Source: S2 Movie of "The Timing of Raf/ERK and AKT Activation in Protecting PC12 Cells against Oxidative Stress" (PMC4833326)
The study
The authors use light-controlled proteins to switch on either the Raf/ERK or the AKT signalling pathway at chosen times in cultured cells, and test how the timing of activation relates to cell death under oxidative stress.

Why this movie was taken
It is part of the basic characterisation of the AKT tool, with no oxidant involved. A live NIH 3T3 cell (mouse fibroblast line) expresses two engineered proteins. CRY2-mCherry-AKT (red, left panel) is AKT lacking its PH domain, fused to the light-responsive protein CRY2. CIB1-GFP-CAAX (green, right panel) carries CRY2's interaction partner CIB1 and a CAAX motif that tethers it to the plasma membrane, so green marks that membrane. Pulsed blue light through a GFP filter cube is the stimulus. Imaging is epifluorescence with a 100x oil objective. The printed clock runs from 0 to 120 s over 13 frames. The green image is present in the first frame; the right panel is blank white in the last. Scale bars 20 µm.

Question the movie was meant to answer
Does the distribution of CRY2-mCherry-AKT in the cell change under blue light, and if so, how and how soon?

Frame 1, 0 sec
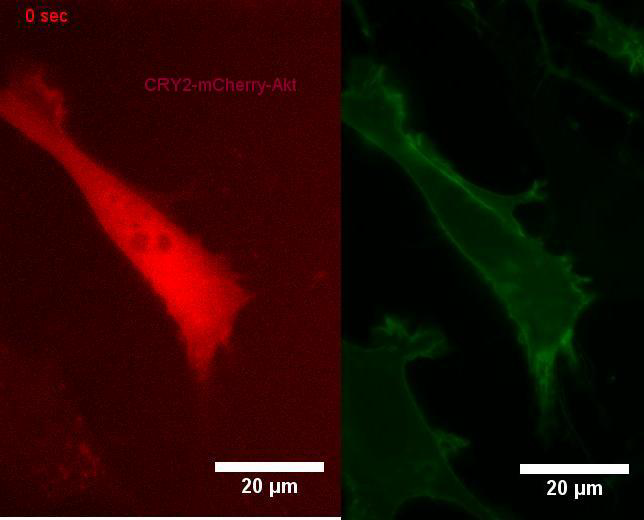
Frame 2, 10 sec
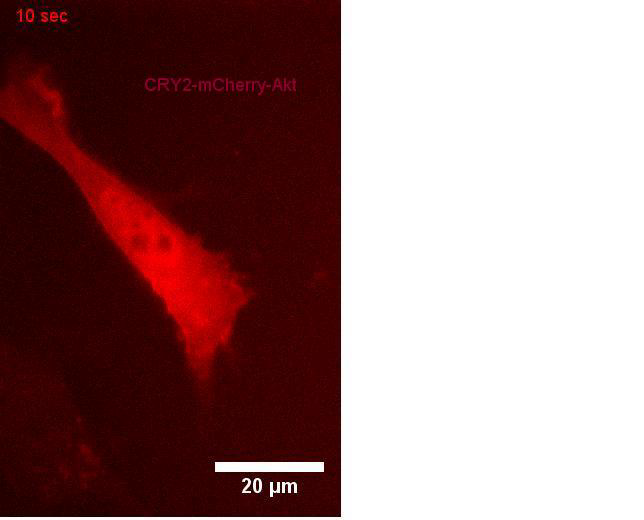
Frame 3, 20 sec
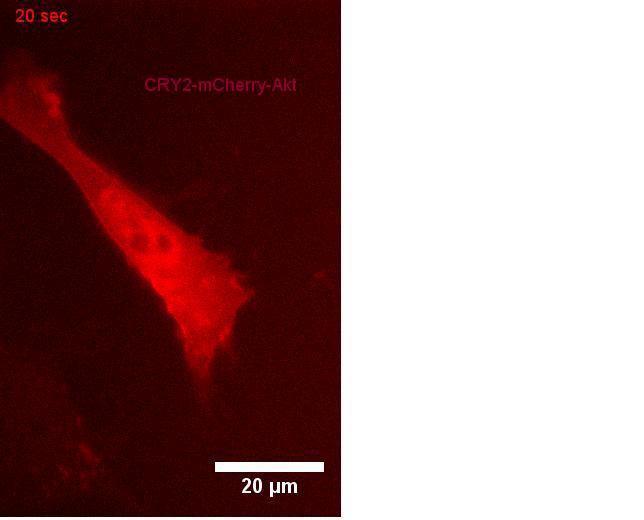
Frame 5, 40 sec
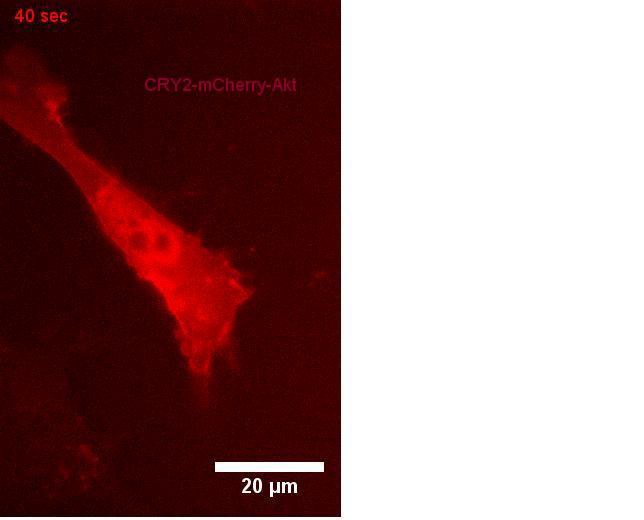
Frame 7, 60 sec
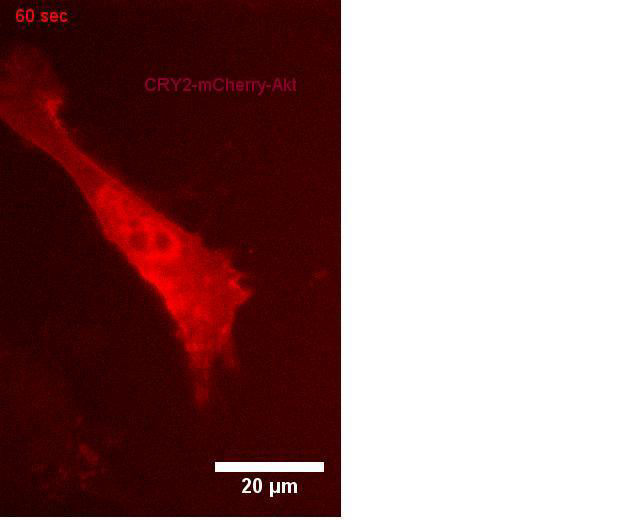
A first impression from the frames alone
A probable nuclear pool of PH-less CRY2-mCherry-AKT is not drained while cytosolic kinase goes to the membrane. Seen: at 0 s the kinase fills this region and the surrounding cytosol with no visible boundary. As neck and broad end dim, an elongated body about 20 µm long with several dark spots stands out by 40 s and stays bright to 120 s. Known: a fusion this large should cross nuclear pores slowly without active transport, and AKT has been reported to shuttle through the nucleus. Inference: light divides the kinase into a fast, membrane-accessible cytosolic pool and a slow nuclear pool. The plateau would then be only a first phase, with the nucleus feeding kinase to the membrane over minutes to hours of illumination. Any nuclear AKT targets would be spared at first. The background does not mention this pool. Nuclear identity is likely but unmarked, and cell thickness contributes.

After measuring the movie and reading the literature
Nuclear share of light-controlled AKT stays put
In one filmed cell, blue light pulled an engineered AKT kinase out of the cell fluid to the outer membrane, but the signal over what is very probably the nucleus hardly changed in two minutes, so the nucleus emerged as a bright oval.

This rests on one opto-AKT cell, without a nuclear dye, optical sections or a soluble-mCherry control; those decisive tests cannot be run on these files.

In the dark, the cell's PH-less AKT fusion fills cytosol and nucleus so evenly that the nuclear edge is invisible; only nucleolus-like dark spots betray it. Under blue light, cytosolic signal falls with a time constant of about 20-36 s to 0.66-0.78 of its start while the cell edge brightens. An oval about 20 µm long around the dark spots ends at 0.997. Its outline appears by 10-20 s. Along the cell's midline, 7 of 7 discs in the oval keep 0.94-1.08 of their signal and 12 of 12 outside keep 0.64-0.87, whatever background is chosen. Separation is not perfect elsewhere: 22.5% of random outside discs reach 0.90, which the ratio map places along the membrane-rich edge.

Thickness is the obvious objection. Pixels of equal starting brightness lose 23-31% in cytosol but at most 8% in the oval. Contrast between nucleoplasm and nucleoli, which cancels haze, does not fall, although focus improved and may flatter it. The nucleolar columns themselves fell 8-13%, as expected if they contain some draining cytosol. I conclude that the oval is the nucleus (95%) and that its kinase exchanges much more slowly than cytosol is captured (85%).

How slowly is less certain. In the Raf1 movie (one cell) the nucleus is dark from the start, and its column gained 9% as cytosol drained, presumably from membrane above and below. Such a gain here could hide a nuclear loss. A two-pool model rejects exchange within 1 min, favours 7-10 min or slower with up to 5% masking, and allows 3-4 min at 10%. That the pore barrier is the cause is inferred; nuclear binding or balanced import is not excluded. The first reader's further claims, late feeding of the membrane and sparing of nuclear targets, are untested in 120 s.

The paper reports only recruitment from the cytosol. Fig 1E is the same cell at 0 and 20 s, uncommented; Fig 2, S2 Fig and S4 Fig show cell death, not localisation. The nearest paper, PA-Akt, describes a cytosolic kinase and models one cytosolic pool. Slow pore crossing by large proteins and light-controlled sequestration to measure nuclear exchange are known. What remains is a modest new example: some opto-AKT may not be immediately recruitable, which a nuclear export signal could test.

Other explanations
1. Thickness or out-of-focus light only. For: cell thickness unmeasured; no soluble mCherry control. Against: equal-brightness test, abrupt boundary, nucleolar contrast from 0 s. S1's nucleus has little kinase, so it does not fully test thickness. About 5%.
2. A nuclear loss of up to about 10% masked by membrane recruited above and below. For: S1 column gain; nucleolar columns in this movie fell 8-13%, so haze there does change. Against: nucleolar contrast did not fall. Alters the rate, not the existence of a slower pool. About 20%.
3. Bleaching or display rescaling. Against: neighbouring regions of one cell diverge; background flat; whole-cell loss 6%. Below 2%.
4. Nuclear binding or light-driven oligomers holding kinase. No puncta seen; not excluded without FRAP. About 10% as a contribution.
5. Active import balancing export. Column ratio near 0.9 at 0 s gives no sign of strong import, but not tested. About 10%.
6. Focus change. Sharpness rose about 25-40% in the first minute, so focus may help the outline appear and may inflate nucleolar contrast; it does not explain a 30% regional fall beside none. About 2%.

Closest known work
Nearest: PMC4589684 (opened by keyword), PA-Akt, CRY2phr fused to Akt kinase domain without PH, recruited to Myr-CIBN. Same: tool design and fast recruitment. Differs: kinase described as cytosolic in the dark and modelled as one cytosolic pool; N/C ratio measured for FoxO1, not the kinase. Its figures, supplement and videos were not viewed, so a visible nuclear pool there is possible.
PMC8313864 (opened by keyword): light-controlled sequestration of mCherry, YAP1 and TAZ on mitochondria, with fitted nuclear entry and exit rates. Same principle; different anchor and proteins.
PMC9437005 (opened by keyword): pore size barrier.
PMC5601944 (opened by keyword): CRY2wt recruited to ER, cytosol nearly depleted; no nuclear pool in passages found.
PMC9062429, PMC11741287, PMC5309899, PMC10393062 (opened by keyword): recruited kinases or GEFs; no undrained nuclear tool pool in passages found.
PMC4748110 (LEXY; listing only).
What is left as new: only that this PH-less opto-AKT, in one 3T3 cell, has such a pool.

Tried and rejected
Exponential fit of the oval trace: degenerate because flat. Neighbour cell as bleaching control: too dim, though nominally falling to 0.56. Scale-bar sharpness as a compression control: also varied. Flanking cytosol as a same-thickness control: 0.92, near the edge where membrane gain mixes in, so neither supports nor refutes. Random-disc placebo: 22.5% of outside discs reach 0.90, so the clean separation holds along the midline, not everywhere. First reader's '40 s' is late (10-20 s); 'no visible boundary at 0 s' is right for the envelope. All 10 searches used; one for a later optoAKT paper was refused, so print coverage is incomplete.

